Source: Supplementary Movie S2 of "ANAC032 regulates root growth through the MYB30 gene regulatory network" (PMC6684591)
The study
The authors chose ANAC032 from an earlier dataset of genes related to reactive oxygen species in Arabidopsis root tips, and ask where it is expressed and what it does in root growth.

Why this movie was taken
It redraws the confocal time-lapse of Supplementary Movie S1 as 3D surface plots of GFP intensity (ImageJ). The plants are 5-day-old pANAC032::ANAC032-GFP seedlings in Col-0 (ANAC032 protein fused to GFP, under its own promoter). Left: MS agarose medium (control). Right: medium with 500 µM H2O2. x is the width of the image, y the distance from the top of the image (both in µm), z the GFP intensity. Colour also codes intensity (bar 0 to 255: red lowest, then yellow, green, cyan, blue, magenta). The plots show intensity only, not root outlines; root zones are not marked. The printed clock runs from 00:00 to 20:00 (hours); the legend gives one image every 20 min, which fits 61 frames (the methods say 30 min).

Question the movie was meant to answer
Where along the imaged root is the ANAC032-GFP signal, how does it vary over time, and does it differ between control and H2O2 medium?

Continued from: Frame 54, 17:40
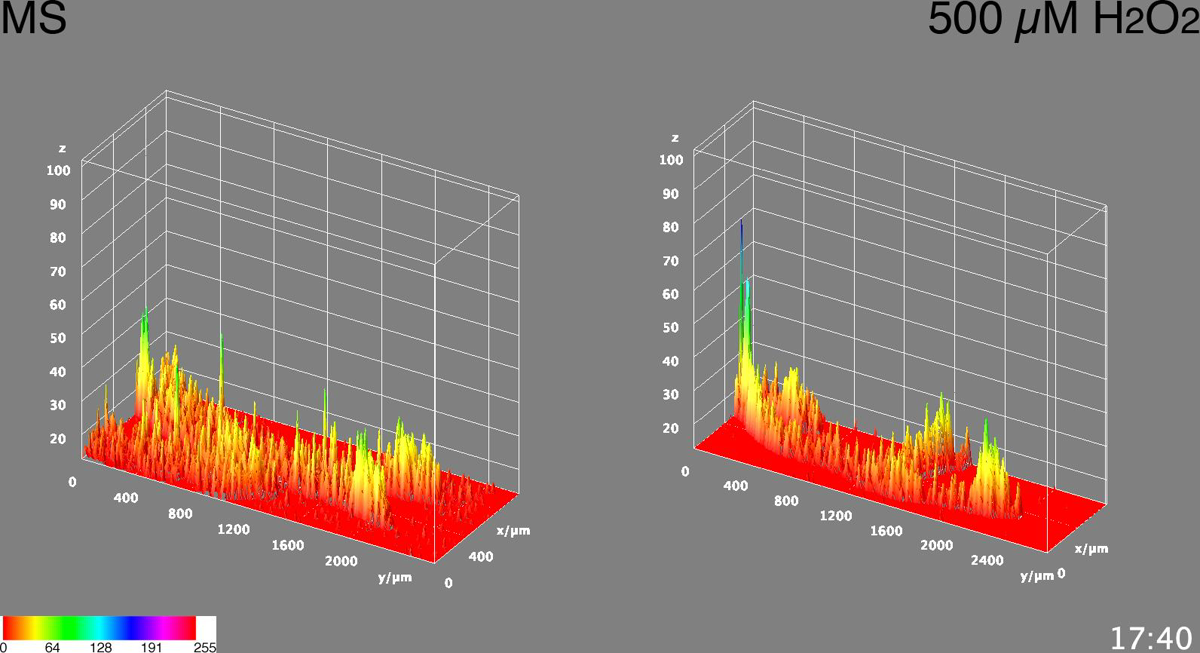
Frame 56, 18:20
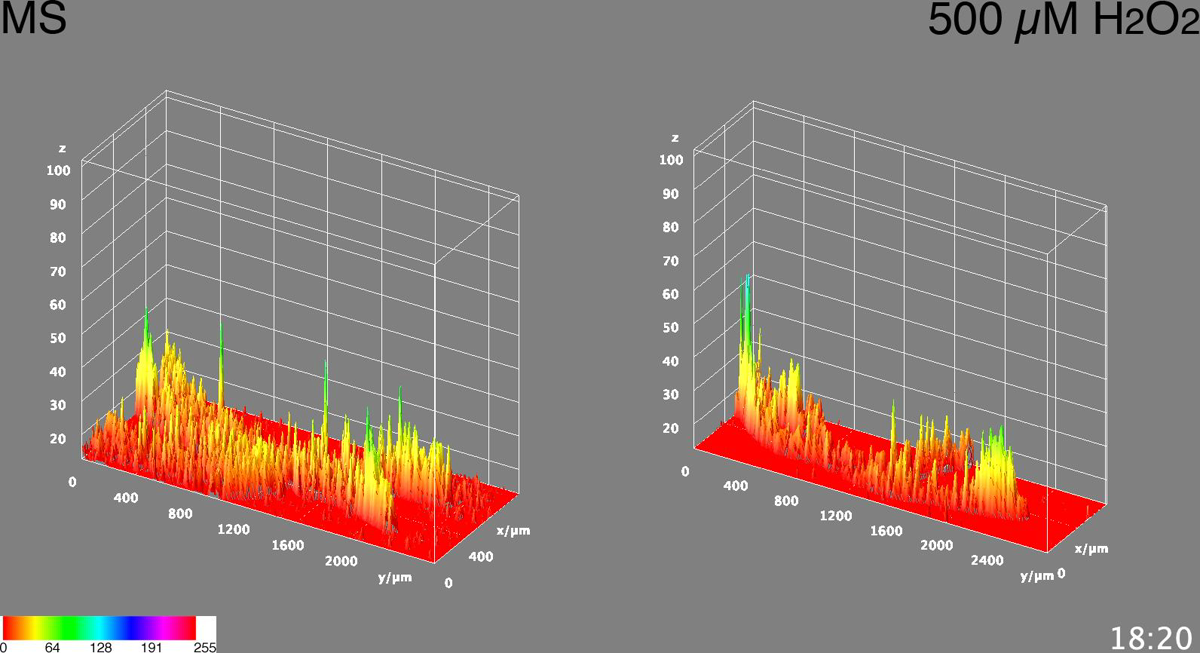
Nuclei just behind the longest treated root's apex are gaining ANAC032 signal, and its tip patch becomes broader and stronger. In the source movie the group spreads through cells leaving the meristem, while neighbouring meristem nuclei also become clearer. More protein and better focus would both contribute.

The second treated root's distal cluster declines because its apex is growing out through the side of the imaged field. This is not evidence that young cells are losing ANAC032. Farther back in that root, more nuclei are becoming visible, so its tissue still in view is gaining labelled cells. The lone spike at 18:20 is new and not evidence of induction.

The low-y peaks, 55 to 60 on H2O2 and about 45 in the control, remain wall strands in the oldest tissue. The 17:40 spike at the border has gone.

Of the two narrow control spikes that stay in place, one is a particle in the medium beside a root, and the other lies in maturing control tissue and probably marks labelled nuclei. The particle should be excluded from ANAC032 readings. Tip advance is about 50 to 80 µm on both media, too little to compare growth.

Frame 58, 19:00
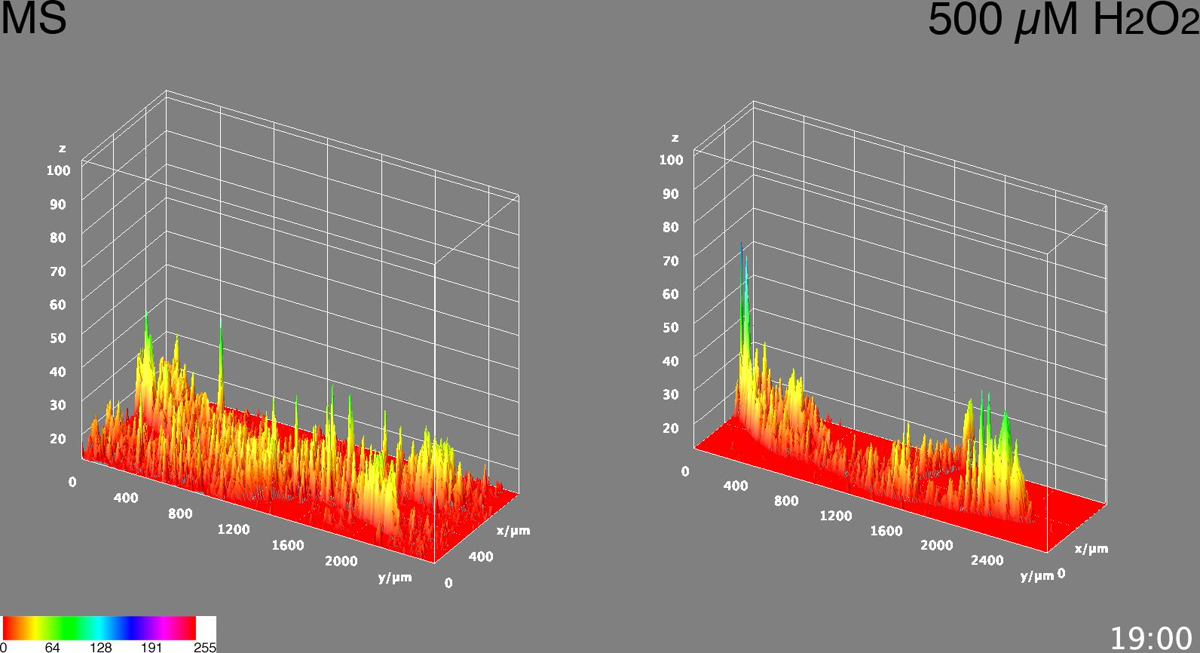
ANAC032 signal continues to rise in nuclei just behind the longest treated root's tip. The tip patch becomes taller by 19:00 after a slight dip. In the source movie about 20 nuclei in this root are now labelled, the brightest ten about 40% stronger than at 18:00, mostly 260 to 400 µm behind the tip. Successive frames show the same growing group, so this is more than a one-frame change in focus. It fits renewed accumulation as cells leave the meristem, without proving H2O2 as the cause.

The narrow peak of the second treated root at 18:40 and 19:00 lies at the side of the field, where the apex is leaving view, and is not interpretable as a local rise. The lone spike of 18:20 is lost.

The low-y peak climbs to the low 60s only within its earlier fluctuations. Its wall strand is unchanged, so no rise in old cells is shown.

In the controls, nuclei behind the tips also remain numerous and bright. The low-y strand keeps its height and the fixed particle spike persists, while the other narrow spike drops. Tips advance about 60 µm in the longest treated root and 60 to 90 µm in the longer controls.

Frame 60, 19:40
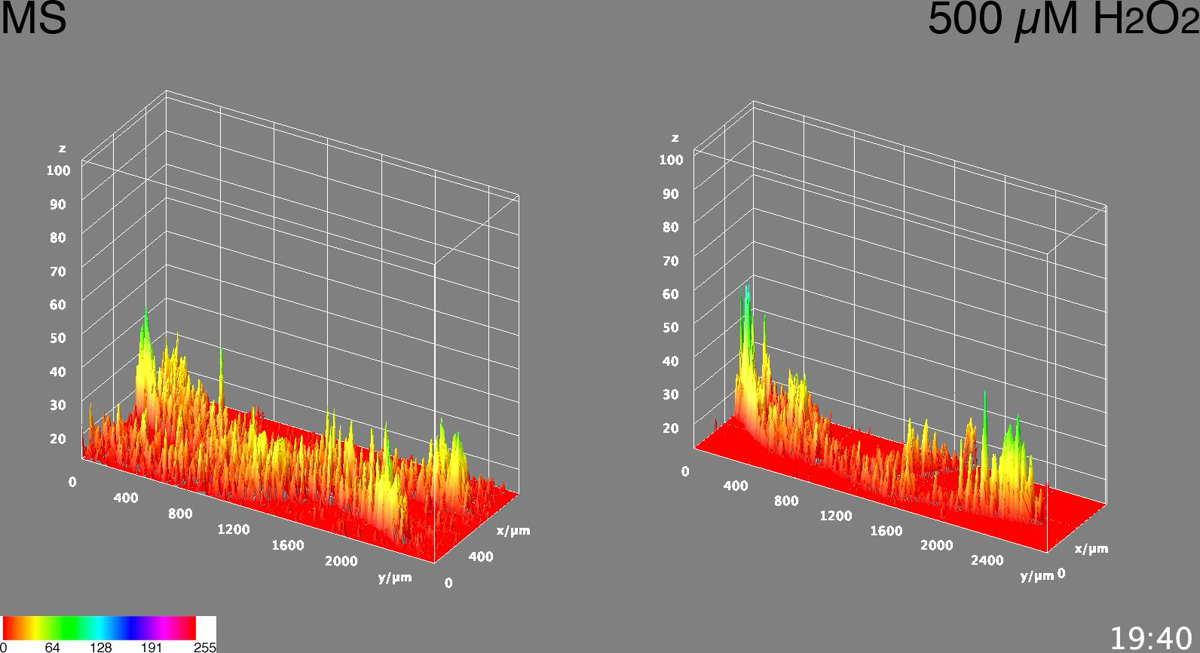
Nuclei behind the longest treated root's apex keep their raised ANAC032 signal. The broad tip patch holds through 19:20 and falls only slightly at 19:40, while a narrow spike from a nucleus just behind it remains tall. In the source movie the same group of bright nuclei persists between the meristem and elongating tissue. The rise seen at 19:00 was therefore not brief, although its cause and any contribution from focus remain open.

The second treated root's distal peak shrinks at the side of the field as its apex leaves view, so it does not report falling protein.

The low-y peak on H2O2 falls from the low 60s to the mid-50s over an unchanged wall strand, which shows the size of its fluctuations. The sharper peak next to it at 19:40 comes mainly from nuclei of the third treated root, now well inside the field.

The control wall strand keeps its peak near 45. Both control distal patches look more compact and slightly taller, at heights overlapping those on H2O2, and control nuclei are again plentiful behind the tips. High distal signal is thus not specific to treatment. Tips advance about 60 µm in the longest treated root and 60 to 90 µm in the controls.

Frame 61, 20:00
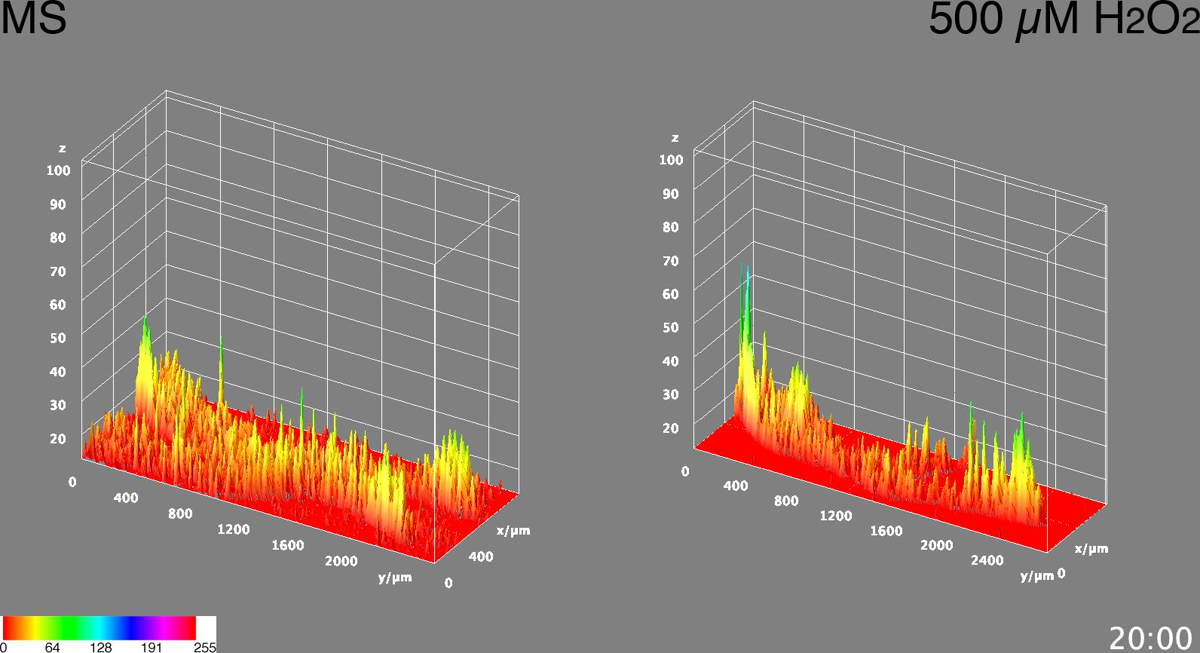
Over the last interval, the roots keep their established patterns. On H2O2, nuclei behind the longest root's tip remain bright: about 15 are labelled, mostly 340 to 590 µm behind the tip, and they make the several separate peaks behind the tip patch. The third treated root also carries labelled nuclei. The second root's apex is leaving the field, so its weaker distal signal is not evidence of less protein.

The tallest peak, back in the low 60s, is still the wall strand in the oldest treated tissue and does not show a high ANAC032 pool. The control peak near 45 has the same kind of source. Control distal patches lose a little height, while nuclei remain bright in maturing tissue, root hairs and cells behind the meristem.

Across 20 hours, the longest treated root has three periods of strong nuclear ANAC032: early, around 12:00 to 15:00, and from about 18:00. Controls begin with fewer, dimmer nuclei and gain many. By the end the brightest nuclei are similar on the two media. Rising expression, slower breakdown, developmental age and focal depth could all contribute. With so few roots, differing on the same medium, an H2O2 effect is not established, and consistent slowing of growth was not seen.

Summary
Root tips add cells that divide, elongate and mature, so distance behind the tip approximates cell age. ANAC032-GFP should report the balance of synthesis and breakdown of this transcription factor, most clearly in nuclei. The source confocal movie (S1) shows that the plotted peaks have several origins. In the longest treated root, bright nuclei rise from about 16 to 24 in the first two hours, mostly 400 to 750 µm behind the tip, and largely fade by 07:00. A second group rises between 11:00 and 12:00, while the apex is out of focus, and fades after 15:00. A third gathers just behind the meristem from about 17:40 and lasts to the end. Controls start with about six dim nuclei and have about 60, over more visible roots, at 20:00.

The tallest fixed peak on H2O2, near 55 to 65 from about 05:00, is a strand of wall signal in the oldest imaged tissue, not nuclei. A weaker control strand gives the peak near 45. Diffuse signal travels with every apex. The longest treated root advances about 1.6 mm along y in 20 hours and the two longer control roots about 1.4 and 2.0 mm, so H2O2 does not clearly slow growth here.

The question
The movie answers only partly. Nuclear ANAC032-GFP lies mainly some 300 to 900 µm behind the tips, from cells leaving the meristem to cells beginning to mature. Other work also places ANAC032 mainly in the transition zone, not the apical meristem [PMC8110921]. The zone moves on with growth and cells left behind lose signal. It varies in bouts in the longest treated root and builds up gradually in controls.

An early difference exists: that treated root has more and brighter nuclei than controls for the first few hours, but already does so at 00:00. The second treated root shows no bright nuclei in view before about 11:00, and by 20:00 the brightest nuclei are similar on both media. An H2O2 effect is therefore suggested by one root, not established. The sustained low-y peak must not be counted as ANAC032 accumulation. Few roots, overlap in the plot, roots entering and leaving the field, and changing focus limit the comparison.

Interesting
1. The treated root's nuclei brighten in three bouts (02:20, 12:20, 19:00). This could be repeated accumulation as new cells leave the meristem, or different layers coming into focus. I am confident of the bouts, less of the cause. Full z-stacks with a nuclear marker of constant level would separate them.

2. The tallest lasting peak is a wall strand, seen on both media. It brightens until about 04:20 and then stays constant. It is brighter than equally stained walls, so stain spill-over alone does not explain it; maturing, lignifying xylem is a guess, as lignin can fluoresce in this range [PMC7288016]. Untransformed Col-0 and spectral separation would test this.

3. Nuclei also brighten in untreated maturing cells and root hairs, especially after 08:00. ANAC032 may rise with development, imaging or stress from mounting. The increase is clear, but newly visible roots add to the count. Scoring each nucleus by distance from its tip, with unimaged controls, would distinguish these. One fixed control spike (07:40 to 20:00) is a particle beside a root and should be excluded.

